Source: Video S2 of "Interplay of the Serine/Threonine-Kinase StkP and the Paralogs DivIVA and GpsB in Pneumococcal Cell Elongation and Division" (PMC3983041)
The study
The authors delete the genes for the related cell division proteins DivIVA and GpsB, singly or together, in the bacterium Streptococcus pneumoniae (laboratory strain R800), and test what these proteins and the kinase StkP do in cell shape, cell wall synthesis and division.

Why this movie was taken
It follows FtsZ over time in live cells, to complement still images. The cells lack gpsB (ΔgpsB). FtsZ, the protein that forms the division ring (Z-ring) in bacteria, is fused to GFP and is the only FtsZ in the cells, made from its native chromosomal locus. Single panel: GFP (green) overlaid on phase contrast (gray; cell bodies look dark). Cells grow on an agarose pad at 30 °C on a widefield epifluorescence microscope. One image every 5 min; the printed clock runs from 0 to 160 min over 33 frames. Scale bar 2 µm. No wild-type cells are shown for comparison.

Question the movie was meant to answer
As cells without GpsB grow, where is FtsZ in each cell, does its arrangement change over time, and what happens to the cells?

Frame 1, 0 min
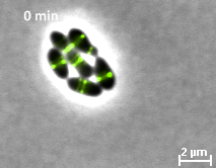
Streptococcus pneumoniae is an ovococcus that builds most of its new wall near midcell. FtsZ polymerises into filaments under the membrane, and this Z-ring recruits the machinery for both peripheral synthesis, which lengthens the cell, and septal synthesis, which closes it. In normal pneumococci, one midcell ring constricts as the septum closes, while FtsZ moves to the future division sites at the daughters' equators. GpsB is thought to help coordinate these two modes of synthesis. The movie asks whether, without it, rings still assemble, stay in place and constrict.

At the start, a compact cluster of roughly seven cell bodies already has assembled FtsZ. Bands cross the cells, several ending in a bright spot at each edge, as expected for a ring seen side-on. Placement near midcell therefore does not strictly require GpsB. However, the lowest cell and the central cell each carry closely spaced parallel bands, so FtsZ is not always confined to a single ring. The flanks of the larger cells stay smooth and convex at their bands, with little visible furrow. These may be young rings, rings splitting toward new sites, or rings stalled before constriction; one frame cannot tell, and there is no wild type here to compare.

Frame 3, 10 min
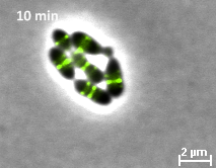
FtsZ is being reorganised within minutes, so these cells can build, close and dismantle rings without GpsB. The small cell at the cluster's upper end, with almost no FtsZ before, now has a midcell ring marked by two edge spots. In the central cell, the main band has shortened at a deepening waist, which argues against a general block in constriction. Faint FtsZ within the lower half may be the start of a daughter ring.

At the neck joining the upper large cell to a tiny round body, FtsZ first narrowed to one spot and then disappeared. This fits a ring closing and disassembling at a very unequal division, although a shrinking or dying cell could also explain the tiny body.

The lowest cell's two bands have moved slightly apart, probably because wall is inserted between them. The right cell has gained a weaker second band beside its bright one. Such splitting may be normal relocation to daughter equators; whether both rings later constrict will be the test.

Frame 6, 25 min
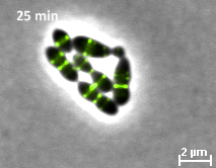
Without GpsB, these cells still hand FtsZ from a closing septum to the daughters' equators. In the central cell, the waist ring shrinks to a small remnant while the lower daughter gains a full equatorial ring, which appeared between 15 and 20 min. Its brightest end lies against the lowest cell's ring, so two edges probably add together there.

In the lowest cell, only one of the paired rings now sits at a waist and is narrowing. The other marks the middle of one half, and a faint third band has appeared in the opposite half. The left cell shows a similar pair, so these doublets look more like daughter rings assembling early, and unequally, than two competing septa. The right cell's bright ring has only begun to furrow, with faint FtsZ above it.

The upper large cell lengthens with no furrow at its main ring, and gains weak FtsZ spots near its tapered pole, possibly misplaced. The tiny body has enlarged and holds faint FtsZ, which weakens the shrinking or dying explanation.

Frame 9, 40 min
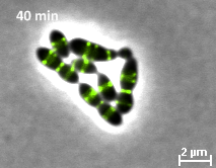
Three septa now close in parallel, each with daughter rings assembling before the mother ring is gone, so the doublets were mostly early handover rather than competing division sites. The central cell's waist remnant disappears by 30 min, leaving a thin neck, and its upper daughter consolidates a ring. In the lowest cell, the waist ring shrinks almost to a single spot as both halves gain strong equatorial bands.

The right and left cells follow: their waist rings shorten as furrows deepen, while FtsZ gathers in both halves. One half leads each time. The right cell's larger upper half already has a broad, multi-stranded band when a thin ring appears below, and the left cell's lower half gains its ring only near 40 min. FtsZ probably shifts gradually as the old ring disassembles.

The upper large cell is the exception. Its main ring persists without a furrow and has a weak neighbour, while the polar spots become a short ring from 30 min, making misplacement more likely. That ring could cut off another small compartment.

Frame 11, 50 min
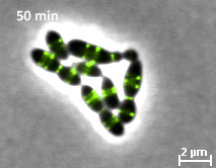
Without GpsB, septa keep closing, but several daughters now spread FtsZ over two bands instead of one tight ring. In the right cell's upper half, the broad band opens into two edge spots about half a micrometre apart on one side, with mainly one on the other, so the strands may be tilted or branched. The left cell's upper half and the central cell's lower daughter also show closely spaced double bands. None has an obvious furrow. That alone does not rule out early handover: in normal pneumococci, small amounts of FtsZ leave the midcell ring in flanking nascent rings early in division (PMC6386697). However, these paired bands are similar in strength, and some strands are tilted, so FtsZ filaments may be failing to condense into one ring.

Meanwhile the lowest cell's waist ring fades to a trace, and the right cell's shortens and dims as its lower daughter's ring strengthens.

In the upper large cell, the second band now rivals the first, still without a furrow. Its polar ring instead shortens at a visible waist, strengthening the case for a misplaced but working septum that could cut off a small compartment. The tiny body still holds only faint FtsZ.

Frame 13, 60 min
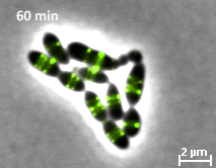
Without GpsB, septa still finish while FtsZ stays poorly gathered in many daughters. The right and left cells' waist rings dim by 55 min and are gone at 60 min, leaving thin necks; a trace lingers at the lowest cell's neck. The upper large cell's polar ring shrinks to a spot, then vanishes, leaving a small compartment with almost no FtsZ. This supports an off-centre septum that really constricts, though separation is not proven. Faint spots just inside the large cell's tapered end could begin another misplaced ring.

In the right cell's upper daughter, FtsZ spreads into a mesh of strands about a micrometre long, whereas its lower sister keeps one tight ring, so condensation does not fail everywhere. The left cell's lower daughter now resolves into two bands, and the lowest cell's upper half has several, without clear furrows. The upper large cell's two bands move slightly apart, and the one nearer the tapered end becomes dominant, probably as wall is inserted between them.

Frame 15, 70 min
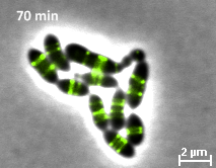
Without GpsB, FtsZ in several daughters is now condensing, but into two rings rather than one. In the right cell's upper daughter, the mesh sorts into two slightly tilted rings 0.8–1 µm apart, with weak FtsZ between them. The left cell's upper daughter does much the same, with one full band near its outer pole and one edge spot well away from it. This corrects my idea that condensation itself fails; gathering filaments at a single site seems to be the weak step. The right cell's lower sister, which I used as the normal counterexample, also opens into two close bands.

Dominance shifts quickly: the left cell's lower daughter goes from two equal bands to one bright and one weak within five minutes, so filaments probably exchange between rings. The central cell's lower daughter lengthens as its bands separate, consistent with wall insertion between them, and none of these doublets shows a clear furrow.

Earlier septa do finish: a clear gap now separates the right cell's daughters. The upper large cell's tapered end gains a faint narrow band, supporting another misplaced ring.

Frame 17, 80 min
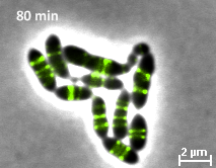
Without GpsB, FtsZ resolves into sharper rings, but in several cells at several sites. The central cell's lower daughter lengthens and now carries a ladder of about four bands, and the lowest cell's upper daughter has two strong rings plus a faint third. The left cell's upper daughter turns its edge spot into a second set of bands. In the right cell, both daughters' doublets spread further apart, to about 1 µm in the upper one, consistent with wall insertion between the rings.

Elsewhere one ring wins: the left cell's lower daughter loads most of its FtsZ into one thick band, and the upper large cell's weaker ring fades, probably as filaments exchange between sites.

One doublet now shows a furrow. The central cell's upper daughter narrows at one band, while its other FtsZ stays broad in only one half. This could still be early, unequal handover. At that daughter's far pole, a tiny pale body now hangs by a thin neck, probably another small compartment cut off near a pole. The upper large cell's polar ring dims at a narrowing tip, consistent with another off-centre septum closing.

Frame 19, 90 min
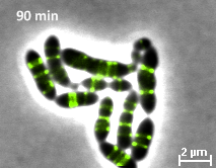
Without GpsB, paired rings now begin to work as septa in the same cell. In the right cell's upper daughter, both rings sharpen and furrows form at each, leaving a middle segment about 1.4 µm long with little organised FtsZ. The central cell's lower daughter also indents at two neighbouring rings. The competing sites I dismissed at 40 min do therefore occur: excess rings can recruit constriction machinery, not just wait as future daughter rings.

Normal-looking handover persists alongside. The central cell's upper daughter loses its waist ring as its furrow becomes a thin neck; one half then gains a clear equatorial ring, and the other's broad FtsZ gathers into one. That supports my handover reading at 80 min.

The right cell's lower daughter pushes its doublet to about 0.6 µm apart without a clear furrow, consistent with wall insertion between the rings. The upper large cell instead spreads FtsZ over several strands, elongating past 4 µm without dividing at its main site.

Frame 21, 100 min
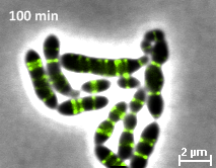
Without GpsB, paired septa now partition cells into compartments that inherit FtsZ unequally. In the central cell's lower daughter, both furrows deepen and round off a segment about 1 µm long, nearly empty of FtsZ, while the segments on either side keep bands. The ring on one side fades before the other, so the two septa probably close out of step. In the right cell's upper daughter, both rings shorten at narrowing waists as the middle segment lengthens to about 1.8 µm. There the middle holds the diffuse FtsZ and faint edge spots, while the outer segments are mostly dark.

The right cell's lower daughter spreads its rings to about 0.85 µm apart. The left cell's lower daughter splits its thick band in two, so the concentration I read as one ring winning at 80 min was temporary.

The upper large cell, now near 5 µm, carries many bands without a main furrow. They may be separate assembly sites, or successive turns of one spiral seen flattened: in Video S1 of the same paper, FtsZ winds as a spiral through an elongated ΔgpsB cell. By contrast, the central cell's upper daughter separates into two cells, each with one midcell ring.

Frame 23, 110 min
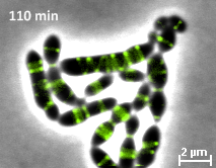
Without GpsB, paired septa keep closing out of step, and compartments empty of FtsZ differ in whether they regain it. In the right cell's upper daughter, one ring disappears at a thin neck while the other shrinks. The middle segment then organises a faint equatorial ring, and one formerly dark outer segment gains a bright one between 105 and 110 min. That emptiness was therefore temporary there, but the other outer segment stays dark, as does the central cell's rounded segment, where one flanking ring is gone and the other is shrinking.

The upper large cell's bands open by 105 min into a zigzag, with oblique strands joining alternate edge spots. FtsZ there is probably wound as a spiral, or as tilted, linked rings, which could explain why it constricts so little. Its tip ring vanishes as a third small compartment pinches off at that end, where the first, the tiny body, now carries a full ring.

New furrows open at off-centre bands: near the lower end of the left cell's upper daughter, and at one ring of its lower daughter's split pair. Ordinary closure persists in the small upper-end cell, whose midcell ring shrinks to a trace while its outer half already holds a ring. Single rings are not stable either: the two newly separated cells from the central cell's upper daughter loosen theirs into broad midcell zones.

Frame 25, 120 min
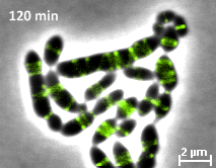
Compartments that closing septa had left nearly without FtsZ can rebuild rings quickly, so their emptiness is not permanent. The central cell's rounded segment gains a band by 115 min as the ring at its neck disappears, then swings free with two edge spots. The right cell's dark outer segment follows, organising an equatorial ring while its neck ring shrinks to a spot. This revises my 110 min contrast: recovery was delayed there, not absent. Subunits released from closing rings, or newly made FtsZ, probably feed these sites.

More FtsZ does not guarantee one site. The right cell's middle segment brightens but spreads its faint ring into many strands, while its other outer segment's ring opens into two bands.

Off-centre septa also progress. The left cell's upper daughter almost pinches off a dark terminal compartment, and its lower daughter's furrow becomes a thin neck. The upper large cell, now about 6.5 µm long, deepens an indentation toward one end, so furrowing there is delayed, not blocked.

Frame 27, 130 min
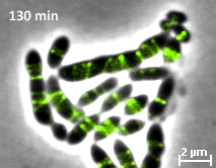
A cell lacking GpsB lyses. In the right cell's upper daughter, the middle segment fills with disordered FtsZ, its signal rising about fivefold between 110 and 125 min while other cells change little, and pale material appears at its flank. By 130 min it is gone, leaving grey remnants and no GFP. The outer segment joined to it by the thin neck also seems lost, with a ghost in its place, though neighbours shift and make tracing uncertain. What broke the wall is not visible. Poorly coordinated synthesis or septum closure could have weakened it, and an incompletely sealed neck could spread the damage; light stress is another possibility. The brightening I read as recovery at 120 min may instead have preceded failure.

Disordered FtsZ is not immediately lethal elsewhere. The upper large cell, now about 7 µm, regroups its FtsZ into roughly three zones, still joined in places by oblique strands, while its off-centre indentation deepens little. The left cell's upper daughter loses its neck ring, leaving the terminal compartment nearly empty of FtsZ.

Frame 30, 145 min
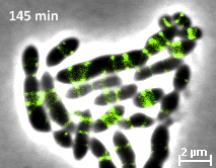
Without GpsB, septum closure continues while FtsZ refills the daughters unevenly. Beside the lysed remnants, a septum finishes over 15 min: its ring narrows to a thin neck, then disappears. It leaves two rounded daughters with little FtsZ, one with only a faint edge spot. The other keeps a weak off-centre zone at its tapering end; the pale piece beyond could be a pinched-off compartment or debris. Handover may simply lag here, since the left cell's nearly empty terminal compartment now gains one clear edge spot.

The upper large cell, now about 8 µm, clearly advances its off-centre septum. Its ring shortens as the indentation becomes a waist, marking off a compartment rich in FtsZ, while the longer remainder keeps several bands without comparable furrows. The left cell's upper daughter also reduces an off-centre ring to faint spots at a deep neck.

Two short cells stay packed with bright, disordered FtsZ yet remain intact, so the brightening before lysis at 130 min is not a reliable warning of failure.

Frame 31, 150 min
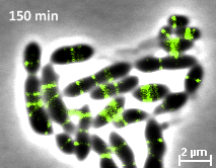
The upper large cell, the most elongated in the group, lyses within one 5-min interval. Its long body and the FtsZ-rich compartment beyond its closing waist both disappear, leaving grey streaks without GFP, while the small cells at that end survive. As in the first lysis, a cell with an advancing septum fails and both sides go, so the wall probably ruptured at or near that septum and the compartments still shared cytoplasm; the rupture point itself was not caught. I used this cell at 130 min as evidence that disorder is not lethal, which now looks premature: repeated, unmatched assembly sites may weaken the wall slowly.

Crowded neighbours shift into the freed space, and the lone cell beside the body swings round.

Elsewhere FtsZ keeps regrouping. The rounded daughter with one edge spot now has a pair, consistent with a delayed ring, and one bright, disordered short cell gathers its FtsZ into a broad midcell zone.

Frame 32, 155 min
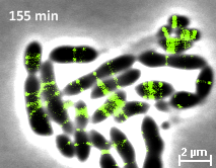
No further cell lyses; the survivors keep rebuilding FtsZ assemblies, some as single rings and some again as several. Beside the first lysed remnants, the rounded daughter's two edge spots are now joined by a faint thread across midcell, confirming that its ring was delayed, not absent. At the neighbouring waist, the mother ring shortens slightly while weak spots appear in the longer half, as in early handover.

The tapering daughter loses its pale end piece and rounds its pole. The piece is now a separate grey body without visible FtsZ, so it was probably an off-centre compartment that pinched off and lost contents, though debris from the lysis remains possible.

In the small cells left beside the second lysis, edge spots sharpen into full bands. The nearly empty cell at the opposite end of the group fills a broad zone. Elsewhere gathering still fails: the lone cell's loose midcell FtsZ opens into two bands, and the bright short cell's broad zone sheds a second band.

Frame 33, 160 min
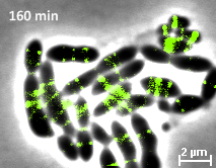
Cells without GpsB end the movie still dividing, with no further lysis but no return to one ring per cell. Two septa finish: in the chain beside the first lysed remnants, the mother ring shrinks to a trace at a thinning neck, leaving daughters with only faint spots, and a bright neck ring at the group's lower edge disappears.

The lone cell now indents at its midcell ring, with a band on each side, so the doublet I called failed gathering at 155 min looks more like early, unequal handover. Elsewhere FtsZ keeps spreading: the bright short cell carries three bands without a clear furrow, and the broad zone in the opposite end cell opens into two sets of spots.

The separated grey body is darker, which weakens my idea that it lost contents. Overall, rings assemble and constrict without GpsB; choosing one site, keeping FtsZ in flat rings and timing closure seem unreliable. Whether that caused the two lyses cannot be seen here.

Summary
FtsZ rings direct wall synthesis in pneumococcus, and GpsB is thought to coordinate wall lengthening with septum closure. Without it, cells still placed bands near midcell at 0 min, and by 25–60 min many rings narrowed and vanished as daughters assembled new ones. From 50 min, FtsZ in several daughters spread over two bands or a mesh, which sorted into separated rings by 70–80 min. Some of these closed as paired septa (90–120 min), cutting cells into segments with unequal FtsZ. Off-centre septa also pinched off small compartments, three of them from one end of the same large cell. That cell elongated to about 8 µm by 145 min; its bands opened into a zigzag by 105 min, probably a spiral or linked tilted rings, with only a late, off-centre furrow. Lysis removed a middle segment and probably its neighbour by 130 min, then the long cell at 150 min. Survivors were still dividing at 160 min. Assembly and constriction therefore work; gathering FtsZ into one flat ring at one site, and closing septa in step, seem unreliable.

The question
The movie answers partly. FtsZ sits in single midcell rings (several cells at 0 min), doublets (50, 90 min), ladders (80–100 min), zigzag strands (105–135 min) or broad disordered zones (130, 160 min). Video S1 of the same paper shows a spiral of FtsZ in an elongated ΔgpsB cell, which supports the spiral reading; one focal plane here cannot prove it. The arrangement changes within 5–10 min: rings split, merge, fade and reassemble. Cells elongate, divide normally or off-centre, are partitioned by paired septa, or lyse (130, 150 min). Which changes are due to losing GpsB is not settled: there is no wild type, normal cells also move FtsZ early into flanking nascent rings (PMC6386697), only one cluster was followed, and GFP fusion or light stress could contribute. Depleting GpsB in another strain, D39, does give very elongated cells and lysis (PMC6335420). Overall GFP brightness jumps between frames (5 and 135 min), so brightness is best compared within a frame. Late crowding blurs cell identity, and cells leave the field.

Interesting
1. Lysis removed compartments on both sides of a closing septum (130 and 150 min). They may still have shared cytoplasm, or failed at a weak septal wall. Low to moderate confidence: two events, rupture points unseen. Test with propidium iodide, photobleaching across necks, lower light, and deletion of the autolysin gene *lytA*.

2. Segments nearly empty of FtsZ rebuilt rings within about 10–25 min (100–120 min). New synthesis or subunits passing through an open neck could supply them. Confidence is moderate for recovery, low for source. Test by photoconverting FtsZ in one segment, and by measuring total FtsZ per compartment.

3. Tiny compartments from unequal divisions can survive: the tiny body seen at 0–10 min more than doubled in area by 60 min and carried a full ring by 110 min, and the small cells at that end hold strong FtsZ at 130–160 min. They probably inherited a chromosome, since growth needs one. Moderate confidence; later lineages are crowded. Test with a nucleoid marker and lineage tracking at lower density.

